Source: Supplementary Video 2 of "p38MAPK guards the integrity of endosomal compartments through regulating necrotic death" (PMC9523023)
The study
The authors expose cultured mouse bone marrow-derived macrophages to Listeria monocytogenes or to synthetic chitosan nanoparticles made to rupture endosomes after uptake, and test which signalling and cell death pathways are involved, using knockout cells and inhibitors.

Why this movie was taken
It tests macrophages from Mlkl-/- mice, which lack MLKL, the executioner of necroptosis. Cells received tunicamycin (an endoplasmic reticulum stressor) and nanoparticles; a companion movie shows tunicamycin alone. In the paper's protocol tunicamycin is given for 6 h before nanoparticles; whether clock zero is nanoparticle addition is not stated. Grey is phase contrast. Red is propidium iodide, a DNA dye that cannot cross an intact plasma membrane. Single panel, IncuCyte live imaging, field 0.95 x 0.65 mm, scale bar 200 µm; printed clock runs from 0:00 to 10:57 (h:min).

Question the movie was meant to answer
Do macrophages lacking MLKL take up propidium iodide during this treatment, and if so, when, where in the field and in how many cells?

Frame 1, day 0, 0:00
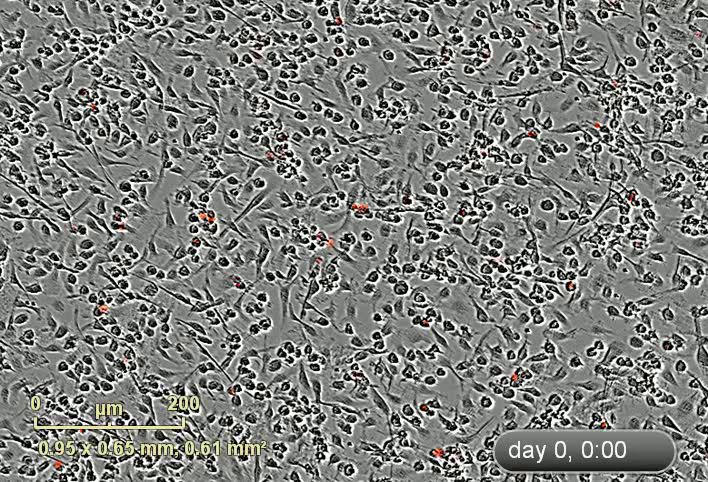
These are mouse bone marrow-derived macrophages, professional phagocytes that flatten on the substrate, extend processes and engulf particles into endosomes that mature into degradative lysosomes. Chitosan nanoparticles turn that uptake against the cell by rupturing the compartment and spilling its contents into the cytosol. Tunicamycin adds a second stress: it blocks N-linked glycosylation, so misfolded proteins build up in the endoplasmic reticulum. In necroptosis, RIPK3 phosphorylates MLKL, which oligomerises and permeabilises the plasma membrane. These cells lack MLKL, so sustained propidium iodide entry would have to come by another route, such as gasdermin pores, secondary necrosis after apoptosis, or direct lysosomal damage.

At clock zero most of the population still excludes propidium iodide, so their plasma membranes are intact. Only a few dozen small positive spots are scattered through a dense culture of many hundreds of cells, several of them in or beside clumps of rounded cells, with no regional focus. They probably mark background death from culture or tunicamycin, though some could be debris or engulfed corpses. Spindle-shaped, well-spread cells lie among many compact, rounded ones; rounding may reflect stress or loose attachment, but does not itself show death. Endosome rupture is not reported by this dye.

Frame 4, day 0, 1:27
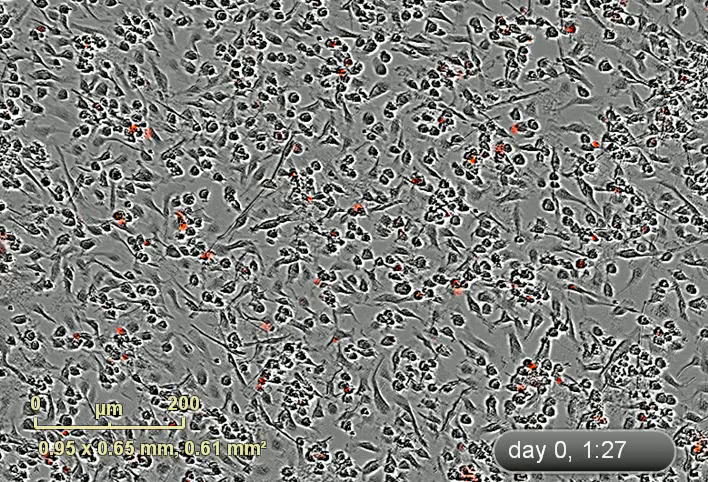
Over this first hour and a half, most of the Mlkl-/- macrophages keep their plasma membranes sealed, but dye entry has already begun to rise. Propidium iodide-positive spots roughly double, from about 25 to about 50 among many hundreds of cells, with most of the gain by 0:57. They stay small and scattered, with no wave of uptake and no focus from which death spreads. Many sit in or against clumps of rounded cells, which could mean that cells die there, that loose corpses collect there, or that neighbours are binding and engulfing them.

The dye-negative cells are still active: spindle-shaped and spread cells change position and outline between scans, and rounded cells regroup into what look like somewhat tighter clusters. Such movement needs a working actin cytoskeleton and ATP, so this is a living population.

The companion culture given tunicamycin alone begins with a similar number of positives and does not rise over the same clock time. Tunicamycin or background death is therefore a poor explanation for even this small increase. Nanoparticle uptake and endosome rupture are probably under way, unseen, since this dye reports only the later loss of plasma membrane integrity.

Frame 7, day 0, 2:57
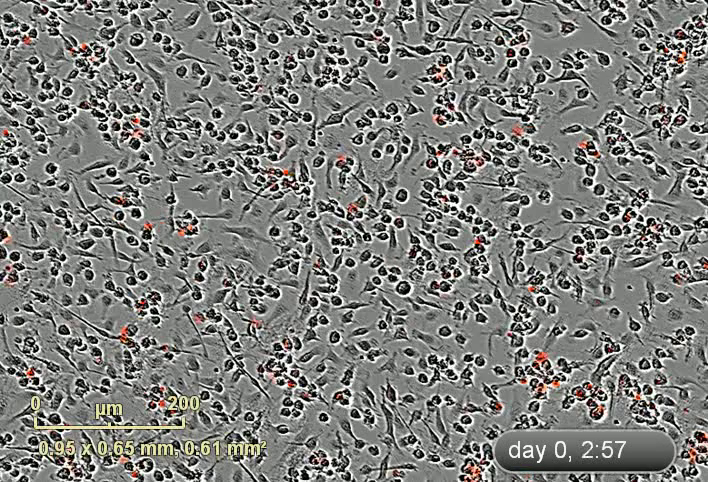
Dye entry stays confined to a minority of the Mlkl-/- macrophages, but it is rising and becoming clustered. Propidium iodide-positive spots increase by roughly a third, to about 70, and the area of signal by about half. The clearest gains are in a few clumps of rounded cells: one in the lower right that held two or three positives now holds about half a dozen, and a clump beside it has gained several. The increase is gradual, with no synchronous wave.

The dye-negative cells keep migrating and regrouping, leaving more bare substrate between aggregates, so adhesion and motility persist in most of them. Because clumps exchange members between scans, a local gain could reflect new membrane failure, corpses being gathered or engulfed by neighbours, or both. The rise across the whole field is harder to explain by gathering, which moves corpses without adding any. A few hazy positives stay almost in place throughout, as expected of dead cells or remnants.

Without MLKL, new permeabilisation needs another route. With tunicamycin alone the positives remain near their starting number at this time, so most of the gain here probably depends on the nanoparticles.

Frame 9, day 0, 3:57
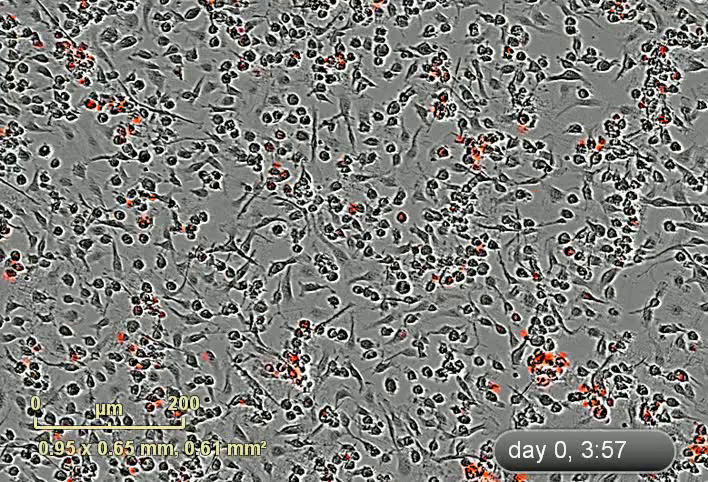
Membrane failure is still limited to a minority of the Mlkl-/- macrophages, but it is speeding up and concentrating in aggregates. About 100 propidium iodide-positive spots are now present, up by almost half in an hour. The lower-right clump has contracted from a loose group into a compact ball about 50 µm wide, studded with bright signal. Clumps at lower centre and upper left have also gained positives. Since the ball tightened as its signal grew, living cells have probably pulled corpses together, while some members newly lost membrane integrity; the scan interval is too long to separate the two within this clump.

Most cells outside these clumps still exclude the dye, and spread and spindle-shaped cells keep relocating. A few elongated cells near the ball carry dim, small spots of dye. These could be corpse fragments engulfed by living phagocytes or the start of dye entry; persistence and brightening would favour entry.

Death is therefore patchy, and loss of MLKL does not prevent it. Cells given tunicamycin alone show about a fifth as many positives at this time and almost no increase from the start, so the nanoparticles account for most of this death. The lethal route remains unresolved.

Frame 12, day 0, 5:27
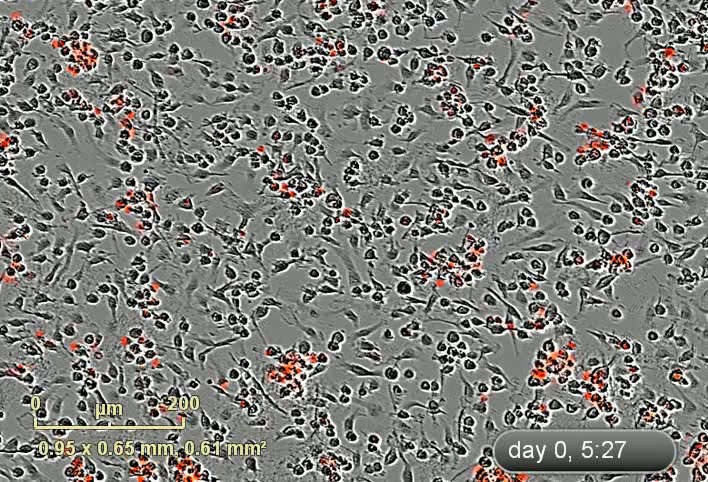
Membrane failure is spreading through the Mlkl-/- culture one aggregate at a time. The upper-left clump, which had scattered positives, has contracted into a compact ball full of propidium iodide signal. The lower-centre clump has packed in many more positives but keeps a ragged outline, and clumps along the lower edge have also gained dye. The first ball, at lower right, stays bright but has loosened slightly and gained little, so its main rise came earlier.

A small cluster in the right half helps separate new death from corpse gathering. Few bright positives lay nearby at 3:57; a few rounded cells there carried weak dye by 4:27, and the group was strongly positive by 4:57. That favours new dye entry among its members. Signal over the whole field also grows by about 70% in this interval, more than gathering could supply, although collection of corpses probably still shapes individual clumps.

Most cells still exclude the dye and keep migrating. The asynchronous pattern could reflect uneven nanoparticle loads, local damage signals from dying neighbours, or already stressed cells clumping; this movie cannot distinguish these. MLKL is dispensable for this death, which is nearly absent with tunicamycin alone.

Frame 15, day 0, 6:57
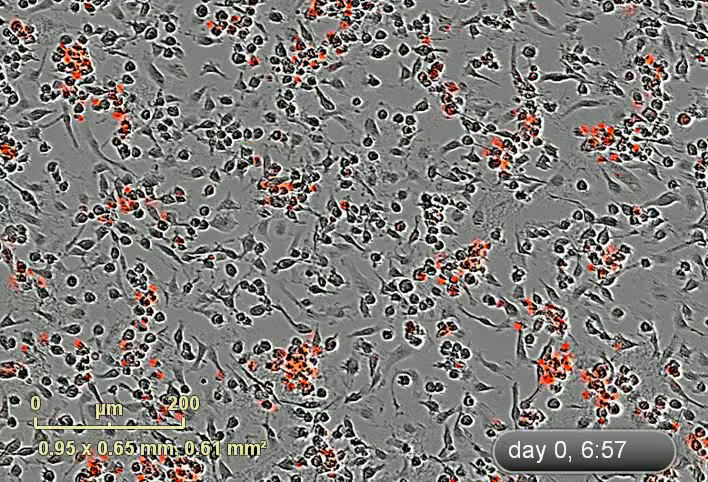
Membrane failure keeps spreading among the Mlkl-/- macrophages by steady additions to many aggregates, still without a field-wide wave. Propidium iodide signal over the whole field grows by about half. The upper-right aggregate enlarges its positive core, clumps along the top centre gain signal strongly, and a group just above the lower-right ball becomes clearly more positive between 6:27 and 6:57. Older aggregates have not finished: the lower-centre clump nearly doubles its dye, the lower-right groups gain about half again, and the upper-left group gains more modestly.

The small right-hand cluster that turned positive around 4:57 has not become a fully dead ball. It loosens as dye-negative rounded cells collect around it, so its positives now sit in a larger group with many unlabelled members, and its dye rises rather than falls. Living macrophages are probably drawn to corpses there, perhaps to engulf them, though engulfment is not resolved. Another nearby clump with a few positives largely disperses, so contact with dead neighbours does not quickly kill every member.

Most cells still exclude the dye, and spread cells continue to move. Death remains local and asynchronous, and its route remains unidentified.

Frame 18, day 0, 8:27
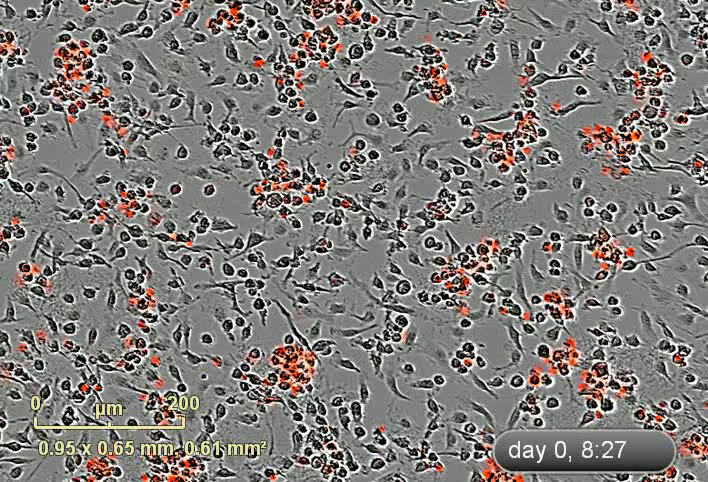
Membrane failure among the Mlkl-/- macrophages continues at much the same pace, while living cells remodel the aggregates that already hold dead cells. The lower-centre clump, still ragged at 7:27, rounds into a compact, propidium iodide-filled ball by 7:57. The first ball at lower right does the opposite: from 7:27 it opens into separate groups of positives, with no net gain in dye across them. Cells without intact membranes cannot crawl, so living neighbours are probably pulling these corpses together and apart. Local brightening is therefore an unreliable count of new deaths.

The field-wide total is a better guide, and it grows by nearly a third. The top-centre clumps gain the most, the aggregate at the centre and the right-hand cluster each gain more than half, and a clump right of top centre becomes more strongly positive by 8:27. Between aggregates, elongated cells near the lower-right groups carry small, discrete bright spots from 7:27 to 8:27, which fits attached or engulfed corpse fragments better than whole-cell permeabilisation.

Most cells still exclude the dye and keep moving, so after more than eight hours death remains partial and asynchronous.

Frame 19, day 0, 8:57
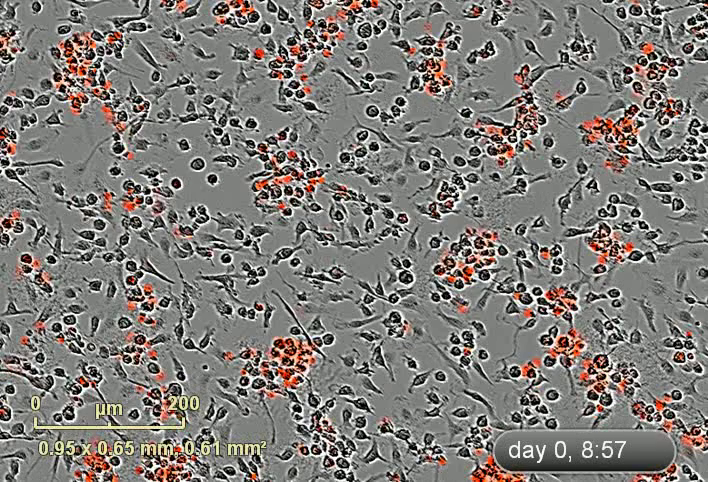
Membrane failure keeps advancing across the Mlkl-/- culture, by a little under a tenth in this half hour, while living cells keep reshaping the aggregates. The upper-left group gains the most propidium iodide signal. The lower-centre ball loosens at its lower left edge and merges with the rounded cells beside it, so positive and dye-negative cells now share one larger group. Right of centre, a ragged, two-part clump draws together into a rounder aggregate with no gain in dye. These opposite changes support active rearrangement by motile neighbours, and show that tightening alone need not raise the signal.

Some gains are less certain. One small rounded cell beside an unlabelled pair near the lower-centre ball now carries dye, and a clump with several positives appears toward the lower right corner where few were seen before. Dye entry and arrival of already dead cells both remain possible, as does engulfed debris for small spots inside dark, rounded cells.

Most cells outside the aggregates still exclude the dye, and spread cells keep changing shape and position, so many remain viable without MLKL.

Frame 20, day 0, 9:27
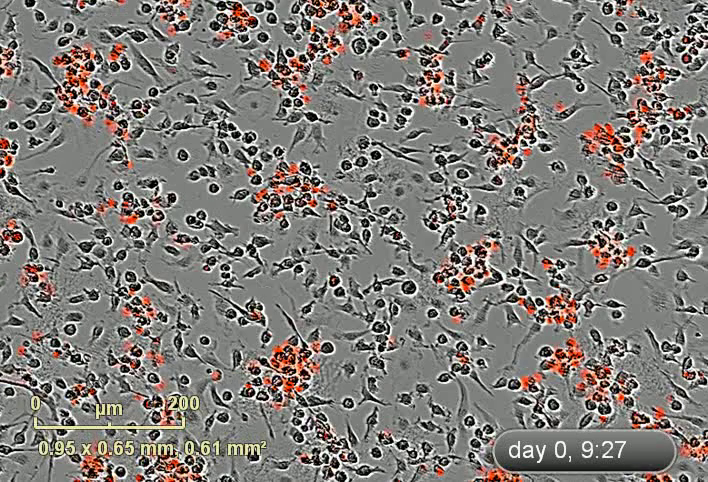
Membrane failure among the Mlkl-/- macrophages takes one of its largest steps of the movie in this half hour, with propidium iodide signal rising by about a tenth or slightly more. The gain is shared: the upper-left, top-centre, upper-right and lower-right aggregates all brighten, while the aggregate right of centre and the right-hand cluster hardly change. Such uneven addition fits separate groups reaching membrane failure at different times. Packing contributes locally, as in the group left of top centre, which becomes more compact and brighter, but it would not by itself raise the whole field.

Corpse handling by living cells continues alongside. The small rounded cell near the lower-centre ball that carried dye at 8:57 had unlabelled neighbours. An elongated macrophage now lies against that group, and the dye sits over its cell body as a small streaked patch. The cell is probably binding or engulfing the corpse, although uptake cannot be confirmed at this resolution. The lower-centre ball loosens further, with dye-negative rounded cells interspersed among positives along its lower edge.

Most cells outside the aggregates still exclude dye and keep moving, so death remains partial, with no synchronous wave.

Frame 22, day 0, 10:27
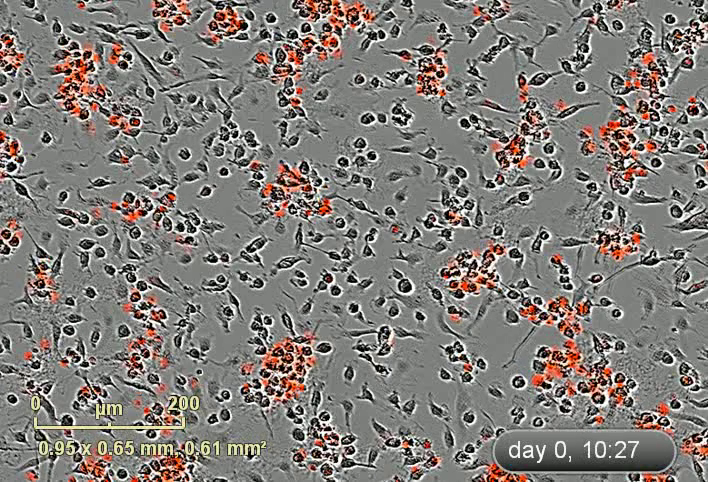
Living macrophages keep regrouping the dead this hour, while membrane failure in the Mlkl-/- culture rises steadily, by about 15%. The two lower-right groups that had opened apart join into one continuous propidium iodide-positive band by 9:57, and the upper-right aggregate is drawn into a longer column with no net gain in dye, as expected of rearrangement. A spindle-shaped cell beside the lower-right aggregates has probably pulled its body into the group above the band, leaving a thin process trailing on the substrate; such motile cells could supply the traction that moves corpses. Near the lower-centre ball, the dye patch over the elongated cell at 9:27 shrinks to a speck by 9:57, which could mean the corpse was carried off, hidden or taken in.

Some gains are probably new dye entry: the compact aggregate right of centre, steady until 9:27, gains nearly half, and the clump right of top centre also brightens. A mostly unlabelled group farther above now shows weak signal. Against rapid killing by contact, a small chain of rounded cells near the lower-right groups still excludes dye below one positive member.

Most cells outside aggregates remain sealed and motile, so death is still partial and asynchronous.

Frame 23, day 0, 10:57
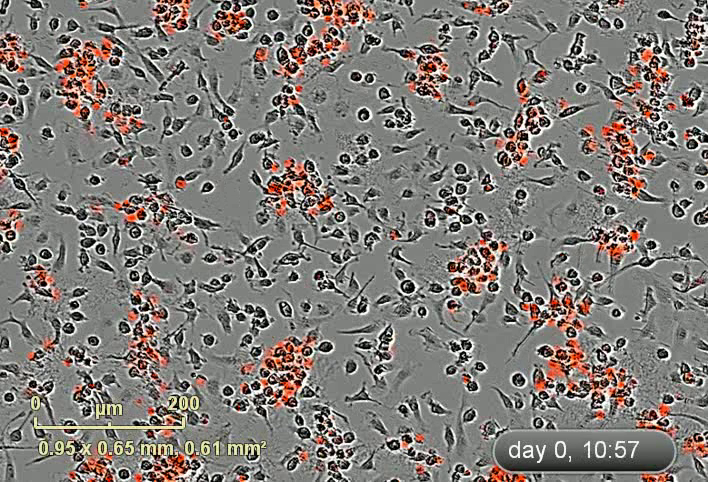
Membrane failure in the Mlkl-/- culture is still advancing in this last half hour, by about 5%, with no plateau, while living macrophages keep reshuffling aggregates. The group right of centre that showed weak signal at 10:27 loosens without brightening, so that gain was probably carried debris or a rearranged corpse rather than spreading dye entry. At the edge of a left-hand aggregate, a bright positive present at 10:27 is gone and a similar one now lies just outside, touching a spindle-shaped cell; the corpse has probably been pulled free. The small chain below one positive member breaks up, and most of its rounded cells still exclude propidium iodide. In the upper right, a spindle-shaped cell beside a positive is replaced by a compact, dye-bearing cell, which could be new entry or a corpse picked up by a neighbour.

Over eleven hours, macrophages lacking MLKL took up the dye steadily and mainly within aggregates across the field, while many cells outside them stayed sealed and motile. With tunicamycin alone, positives rose only from about 20 to 30-40, against about 250 here. The nanoparticles are therefore needed for most of this death and MLKL is not; any partial MLKL contribution needs wild-type cells.

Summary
Macrophages engulf chitosan nanoparticles into endosomes, which the particles are designed to rupture, while tunicamycin stresses the endoplasmic reticulum. Propidium iodide reports only the later loss of plasma membrane integrity, here in cells lacking MLKL. At 0:00 most cells were sealed, with about 25 scattered positives. Positives doubled by 1:27 and reached about 70 by 2:57, then concentrated in aggregates: a compact, dye-filled ball formed at lower right by 3:57 and another at upper left by 5:27, while the lower-centre clump filled more raggedly and rounded up by 7:57. A small right-hand cluster turned positive between 4:27 and 4:57, favouring new membrane failure there.

By 6:57 many aggregates across the field contained positives, without a synchronous wave. From about 7:27 living cells visibly reshaped aggregates, opening the lower-right ball and rejoining its groups into a band by 9:57. Dye signal nevertheless kept climbing at a nearly steady rate to the end, with no plateau. Cells outside aggregates mostly stayed sealed, and spread cells kept moving throughout.

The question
Yes: macrophages lacking MLKL take up propidium iodide. Spots rise from about 25 at 0:00 to about 100 at 3:57, 170 at 6:57 and 250 at 10:57, and the area of signal grows about thirtyfold. The rise begins within the first hour, steepens from about 3 to 4 h, and then continues steadily. It occurs mostly in aggregates of rounded cells across the whole field. At the end positives number very roughly a third of the visible cell bodies; crowding, overlap and possible engulfed fragments make this an estimate. Rearranging corpses cannot raise the field-wide total this much, so most of the increase is new dye entry. In the companion culture given tunicamycin alone, positives start equally low and reach only 30 to 40. MLKL is therefore not essential, and nanoparticles are needed for most of the death. Each condition is one field, and without nanoparticles alone the movies cannot show whether tunicamycin is required. They also cannot identify the route or a partial MLKL contribution. One candidate is direct lysosomal damage: carbon black nanoparticles kill macrophages by necrosis with lysosome rupture and cathepsin B release (PMC7150486).

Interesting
1. Cells gather into aggregates, leaving barer substrate (0:00 versus 10:57). Substrate also opens up with tunicamycin alone, but about a third as much and without dye-filled balls. Stressed cells may clump first, and dying cells may then strengthen the gathering; the gathering is clear, its cause uncertain. Tracking nuclei of all cells with a permeant dye, with and without apyrase to remove extracellular ATP, would test order and one candidate signal.

2. Some neighbours of dead cells stay sealed for hours. The right-hand cluster, positive at 4:57, collected many unlabelled cells by 6:57; its dye then grew by more than half to 8:27 and levelled off. Contact alone seems insufficient for rapid killing, with moderate confidence because cells move between scans. Fluorescent nanoparticles plus a galectin-3 reporter of endosome rupture would show whether survivors took up fewer particles or tolerated rupture.

3. Elongated cells carry small dye-positive spots, and one lies over a former corpse's position at 9:27, where the dye shrinks to a speck by 9:57. Stressed macrophages may still clear corpses, but binding, transport and early dye entry remain possible, so confidence is low. Confocal imaging of pH-sensitive labelled corpses, with cytochalasin D as an uptake block, would test engulfment.

